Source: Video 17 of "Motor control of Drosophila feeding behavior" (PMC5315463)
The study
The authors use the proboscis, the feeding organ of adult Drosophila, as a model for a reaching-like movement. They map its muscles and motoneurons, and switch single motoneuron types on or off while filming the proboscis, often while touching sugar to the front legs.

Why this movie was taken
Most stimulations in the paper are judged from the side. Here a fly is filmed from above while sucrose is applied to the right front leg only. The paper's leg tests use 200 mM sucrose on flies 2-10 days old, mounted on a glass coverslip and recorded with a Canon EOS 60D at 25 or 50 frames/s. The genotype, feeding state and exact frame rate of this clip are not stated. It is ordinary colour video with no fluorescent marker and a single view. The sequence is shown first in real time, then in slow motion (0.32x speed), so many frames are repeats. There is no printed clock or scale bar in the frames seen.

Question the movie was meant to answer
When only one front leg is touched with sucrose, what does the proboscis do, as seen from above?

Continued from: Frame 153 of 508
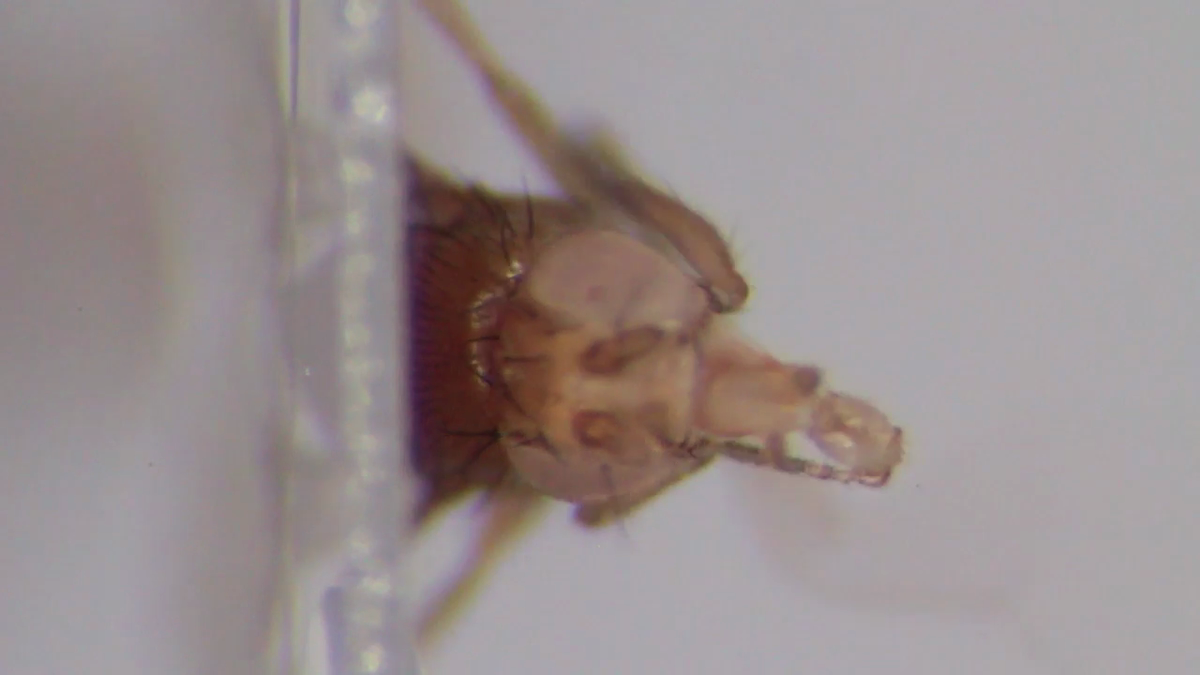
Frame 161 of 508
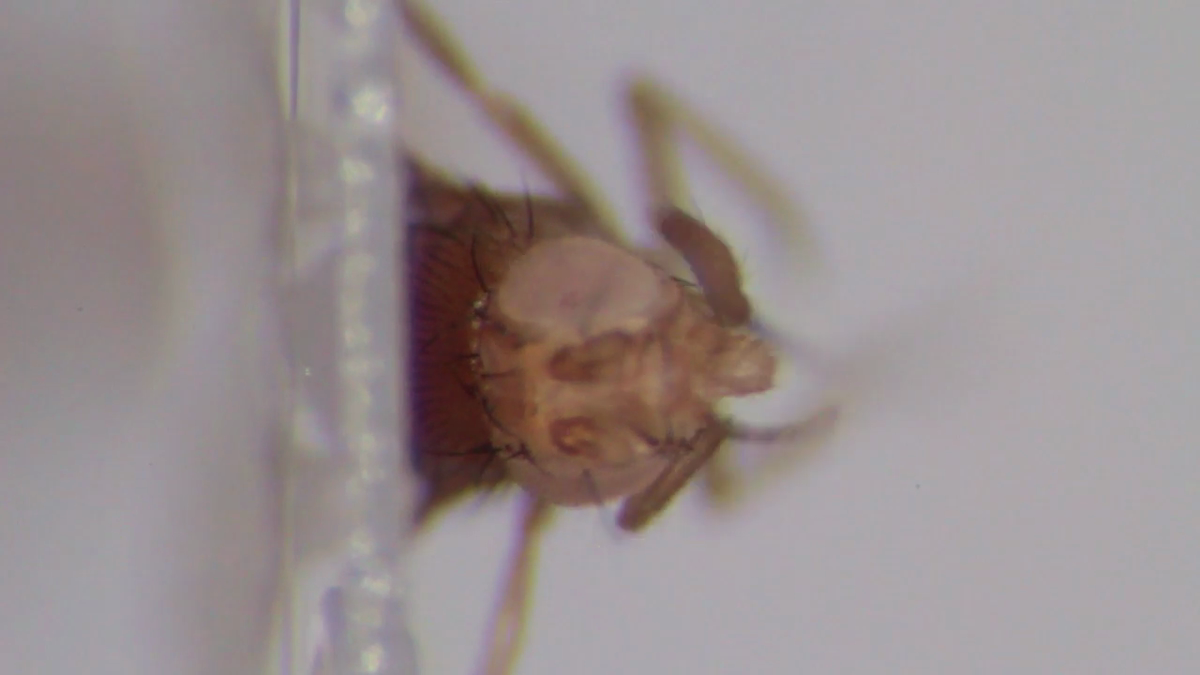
The fly now retracts its proboscis almost completely, ending the renewed reach. The labella first narrow into a closed-looking, pointed tip while the rostrum begins to draw in. The rostrum shortens further with the haustellum still fairly straight, and the remaining tip then collapses to a short stub at the face. This staged withdrawal probably combines falling protractor and extensor drive with active retractor contraction, since no leg is seen pushing the proboscis back. The aim also returns close to the midline, and the head draws back and undoes part of its rightward turn, so neck and proboscis relax together.

The right front tarsus still lies beside the tip as retraction starts and separates only near the end, so losing that contact was not the trigger. With no drop present, fading taste input or central drive is more likely. The tarsus curls, then straightens; the left foreleg reaches forward as other legs sweep, so leg activity continues after feeding drive falls.

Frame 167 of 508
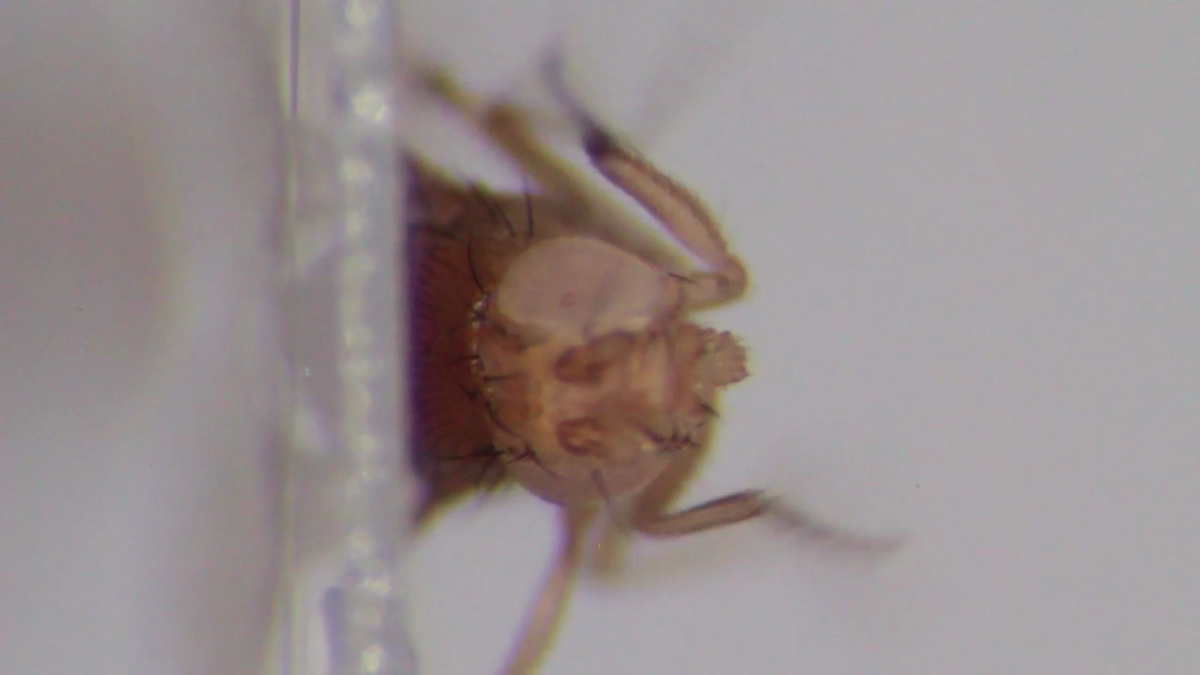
The fly finishes withdrawing its proboscis, so its feeding motor system returns close to the unstimulated state while its leg circuits stay active. After the earlier collapse, the remaining stub draws in slowly and by small steps until only a short, bristly projection near the midline is left, much like the baseline. Most of the movement was therefore a fast folding, followed by a slower settling. This probably reflects residual retractor contraction, or elastic recoil as the last protractor drive fades. The right femur swings close beside the stub midway, but the shortening begins before this and continues after it, so a push is unlikely to be the main cause.

The right foreleg swings outward, forward and then partly outward again, while the left foreleg refolds beside the eye before opening its tibia and tarsus. A paler right leg also sweeps widely. With no drop in view, these are probably searching or struggling movements, and they do not evoke another reach.

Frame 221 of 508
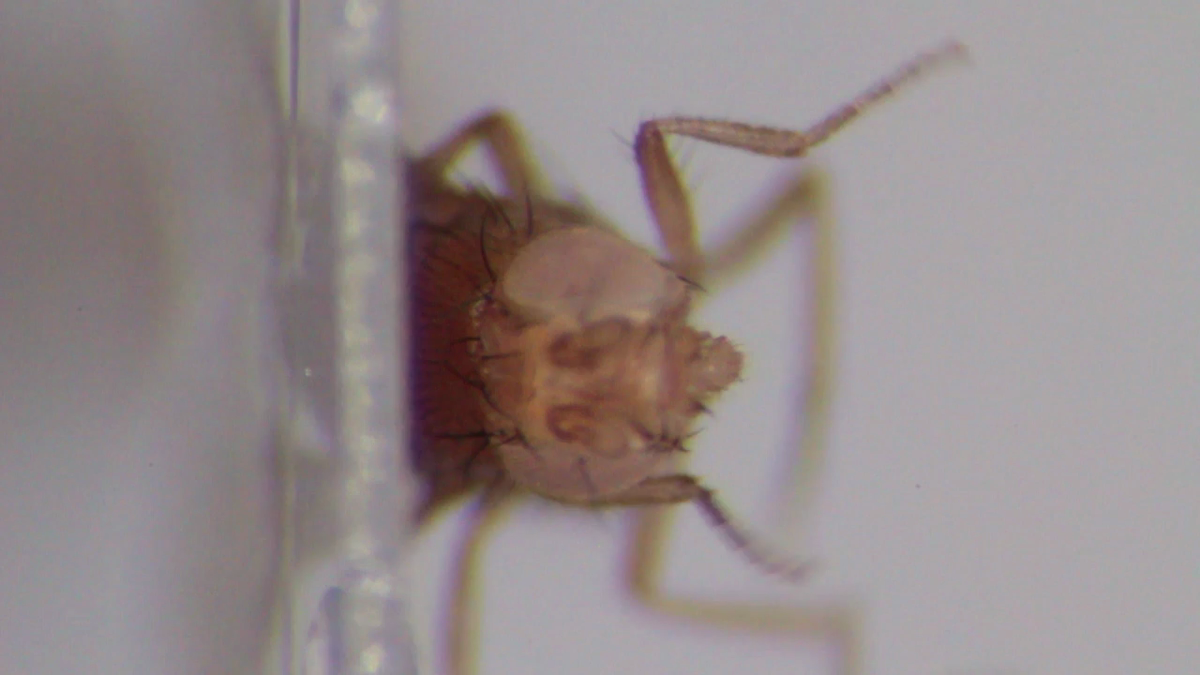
The fly's feeding motor system stays at rest while its leg movements die down. After a last small settling, the short, bristly projection below the antennae keeps the same length and near-midline position, so neither the sugar left on the foot, if any remains, nor persistent central activity brings out another reach.

The right femur swings inward past the mouthparts twice, once across their front, and the proboscis does not respond, so brushing or passing contact is not enough to evoke it. A paler leg passes beneath the face, again with no response. The right front leg then holds its tibia beside the eye with the tarsus straight ahead, while the left front leg stays folded back. For about the last 25 frames before the break, the front legs barely move and only a paler right leg drifts. With no drop in view, the earlier movements are probably searching or struggling, and their decline suggests that the arousal that accompanied the taste response is fading too.

A short blank then separates the real-time sequence from the slow-motion replay, which begins in the last frame here. Its spread left foreleg belongs to the unstimulated fly just before the drop arrived, not to recovery after sugar, and the slower pace to come is not a real slowing of the legs.

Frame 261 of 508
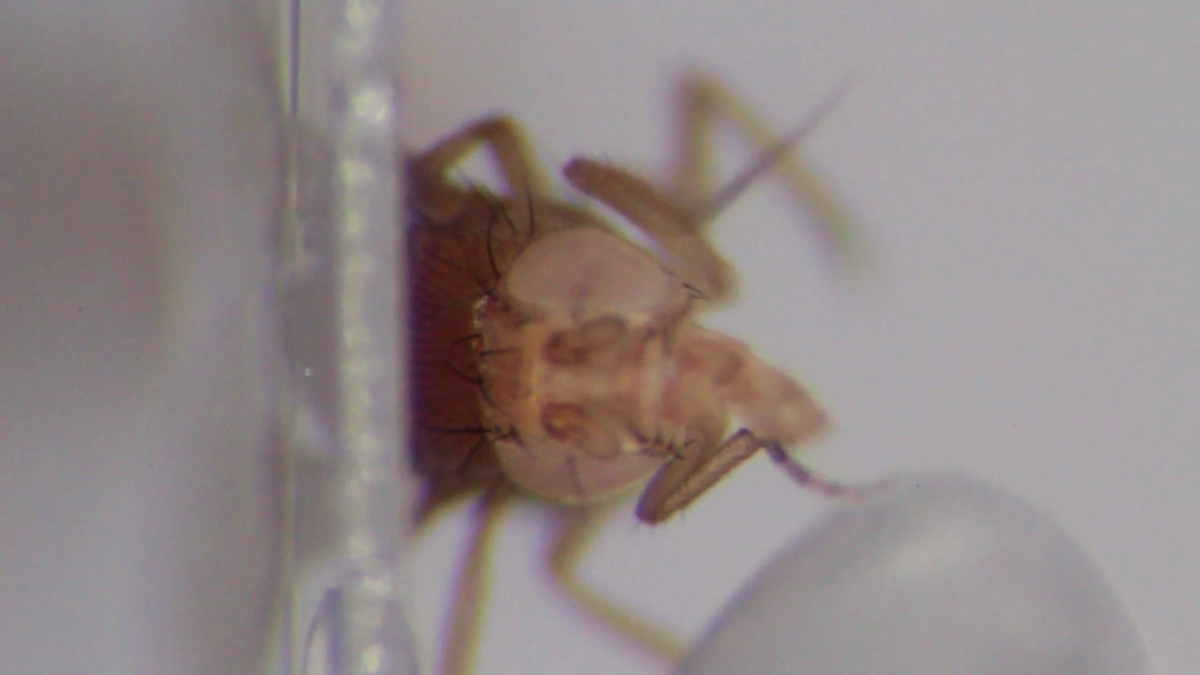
The fly's sugar-evoked reach is shown again in slow motion: the drop, leg movements and proboscis path match the first response, so this is the same event and not a second trial. The replay separates its steps. The right front tarsus meets the drop and stays at its edge for about five original frames while the mouthparts still look at rest; the rostrum then bulges forward near the midline, and only afterward does the haustellum unfold toward the fly's right. Protractor drive therefore probably leads, with extensor drive and left–right imbalance becoming evident as the haustellum emerges. In other work, the rostrum protractor and the haustellum extensor are separate muscles with their own motoneurons, and silencing the protractor's motoneuron also stops the haustellum from extending [PMC7316511], which fits this order. The tip is still narrow, suggesting closed labella.

The paler right leg already overlaps the drop well before the response, which begins only after front-tarsus contact. This favours the front leg as trigger, though true contact by the blurred leg is uncertain. The right front leg swings inward beside the rostrum, but a push from there would not turn the proboscis rightward. The left front leg stays spread during the first bulge and starts to fold back only as the haustellum emerges, so its folding does not start the reach.

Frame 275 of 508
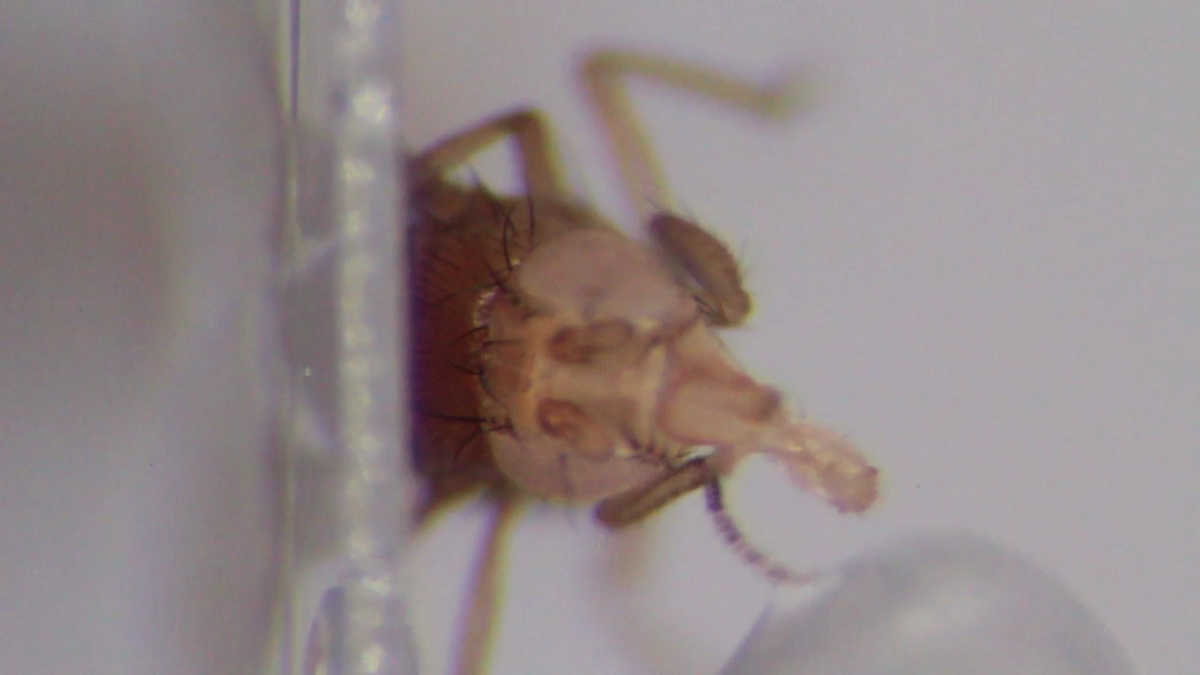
The fly completes its rightward reach, then holds it while the aim begins to ease. From the narrow, half-unfolded state, the haustellum swings and lengthens quickly until its tip lies over the right tarsal tip at the edge of the drop, about 30 degrees off the midline. The tip then creeps forward and slightly back toward the midline, as the drop and tarsus move away, with the head nearly still. Extensor drive therefore probably keeps building or holds while left–right imbalance starts to fade, again suggesting that reach and aim are separately adjusted and the tip does not follow the drop.

The tip turns from pointed to blunt, and although it passes very close to the liquid, drinking is not evident. The right front tarsus bends away from the proboscis yet stays joined to the drop, whose surface it pulls into a small peak. This foot is therefore truly wetted, and sugar input can persist. The paler right leg blurs and appears to leave the drop late, without ending the reach.

The left front leg finishes folding, flicks its tarsus once and refolds, without redirecting the proboscis.

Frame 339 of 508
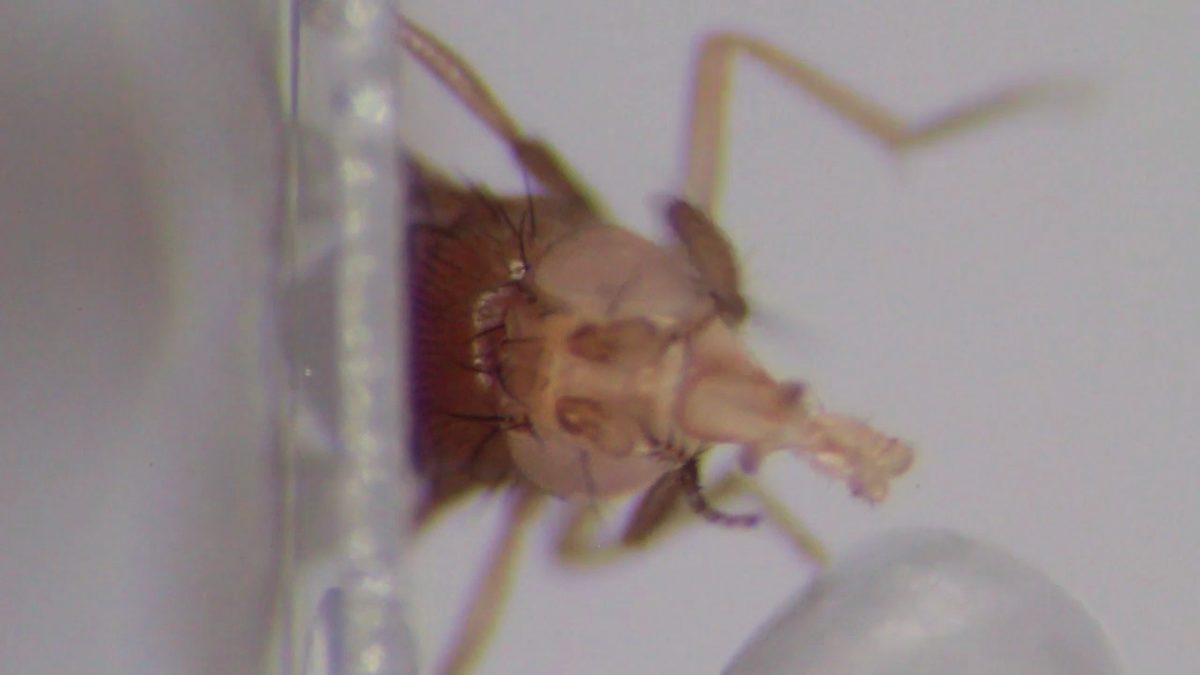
The fly keeps reaching after its right front tarsus has left the drop, but it aims less strongly to the side. This is the same hold seen in real time. The liquid neck breaks early, the tarsus pulls away and curls below the rostrum, and soon afterward the paler right leg reaches the drop's edge. The haustellum swings further toward the midline, from about 26 to 16 degrees off it, then steadies, still tilted rightward. Fading front-leg taste input probably weakens the left–right imbalance, although this easing began before contact was lost. The second leg's apparent contact does not restore the stronger aim, though it could help sustain extension, as could sugar residue or persistent central drive.

By the end the tip splits into two rounded projections, probably the labellar lobes parting while still clear of the liquid. Opening therefore seems to come well after extension, as preparation to feed rather than drinking. A small forward head shift adds to the reach.

The left front tarsus flicks forward and refolds every three or four original frames, a steady rhythm that does not redirect the proboscis, so leg and proboscis rhythms are not locked together here.

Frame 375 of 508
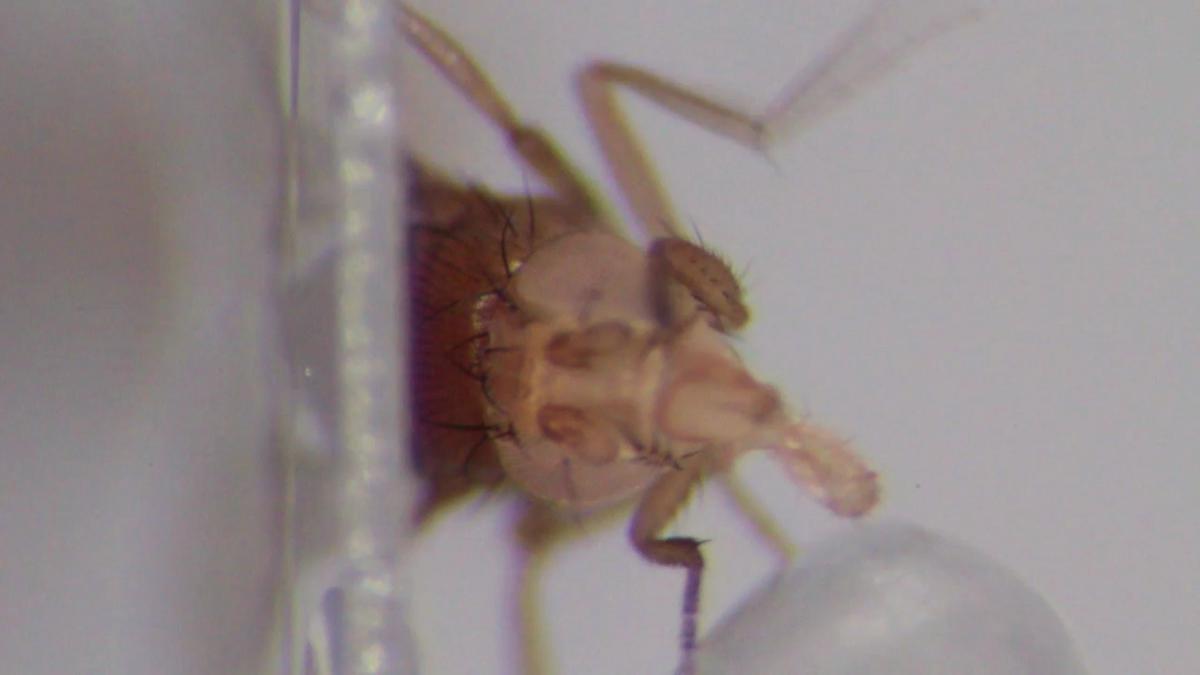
The fly re-aims its proboscis toward the stimulated side, in the slow-motion replay of the turn seen earlier. The haustellum first holds its more central aim while the tip changes from two parted lobes to a single rounded end, probably the labella closing. A few original frames later the rostrum tilts and the haustellum swings rightward in one quick step, bringing the tip very near the drop, and both hold there after a slight rebound. Left–right imbalance in muscle drive probably rises abruptly on top of sustained extension.

The replay confirms the order: the proboscis has largely turned before the right front tarsus is seen uncurled at the drop, so fresh contact by that tarsus is unlikely to be the trigger. Leg and proboscis start to move in the same original frame, so a shared motor command fits better; sugar residue or delayed input from the paler right leg, still at the drop, is also possible.

The left front tarsus lies along the rostrum more than once while the aim stays put, has lifted away when the turn starts, and returns only after it. This argues against a simple push. Drinking is still not evident.

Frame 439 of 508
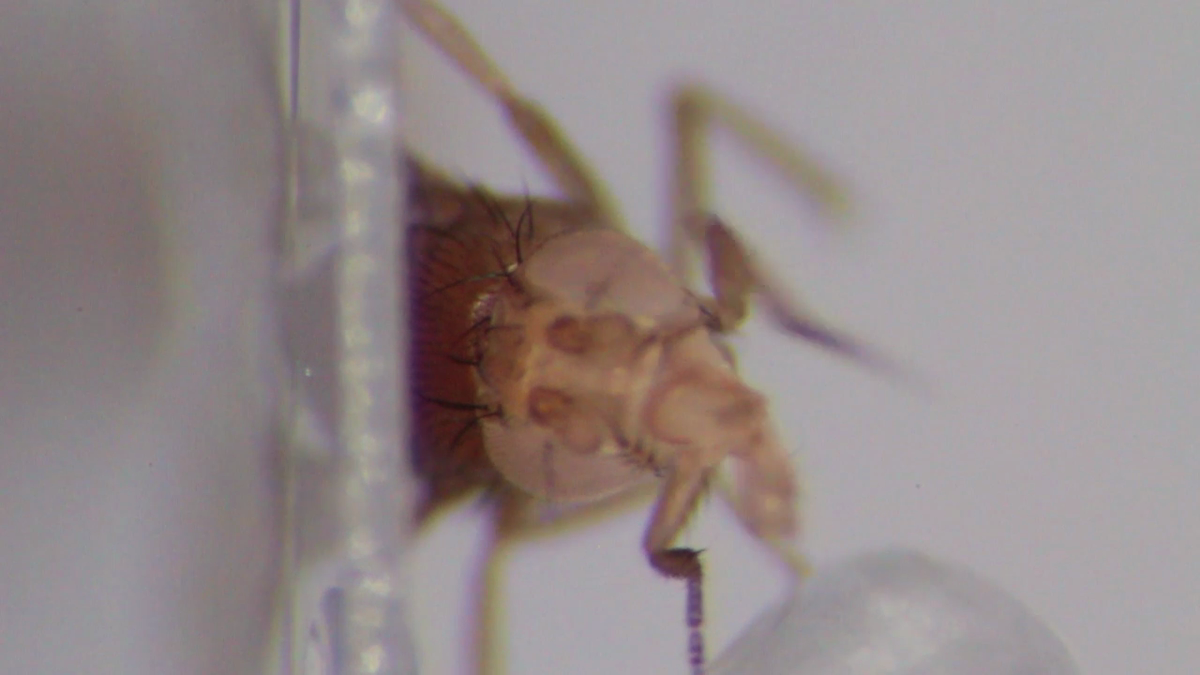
The fly now repeats its reach as cycles on the stimulated side, rather than holding one fixed pose. The tip stays rounded at first, resting against the very edge of the drop, and then parts into two lobes, probably the labella opening. The haustellum next swings sharply further right, to nearly 50 degrees off the midline, with its end closed and the rostrum looking shorter. It re-extends forward with the lobes parted again, and bends right once more about ten original frames after the first bend.

The right front tarsus and the paler right leg stay at the drop throughout, so taste contact does not visibly switch with each cycle. Each bend follows an opening and closing of the labella, as the earlier re-aiming turn did. A central rhythm probably modulates left–right imbalance, extension and labellar opening on top of sustained sugar drive; these could be repeated attempts to find the liquid as the drop recedes slightly. The head yaws a little rightward during the bends, so the neck adds to the aim.

The left front tarsus flicks forward every four or five original frames, at both bends but also in between while the lobes are parted. It therefore runs about twice as fast as the proboscis cycle. Brief contact with the drop cannot be excluded early on, but drinking is not evident.

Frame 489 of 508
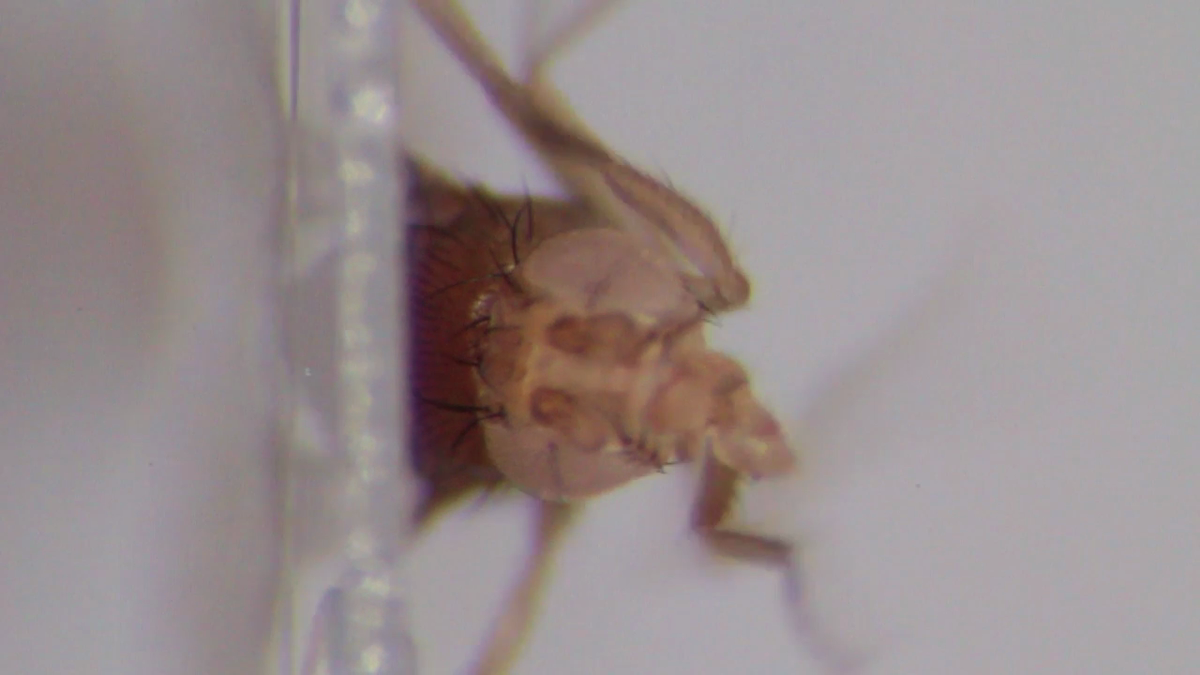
The fly makes one more open-mouthed reach, then pulls the proboscis partly in. From the bent pose, the rostrum and haustellum straighten toward the fly's right and hold while the labella part, most widely mid-hold; the tip comes very close to the drop, but drinking is not evident. The tip then closes, the rostrum shortens and the haustellum bends right again, about ten original frames after the previous bend.

This bend begins while the right front tarsus and the paler right leg still appear to touch the drop, so losing the drop does not start it. It probably belongs to the same central rhythm, and no re-extension follows once the drop has left and both legs have come free. That difference suggests that continued taste input is needed to renew each reach, although the rhythm could also have been ending by itself.

The right foreleg then folds beneath the haustellum, whose aim begins to ease forward, suggesting falling one-sided drive or mechanical contact. The left front tarsus flicks forward once during the open-mouthed hold and again just as this bend begins, as it did at the earlier bends, then stays folded while the bend is held.

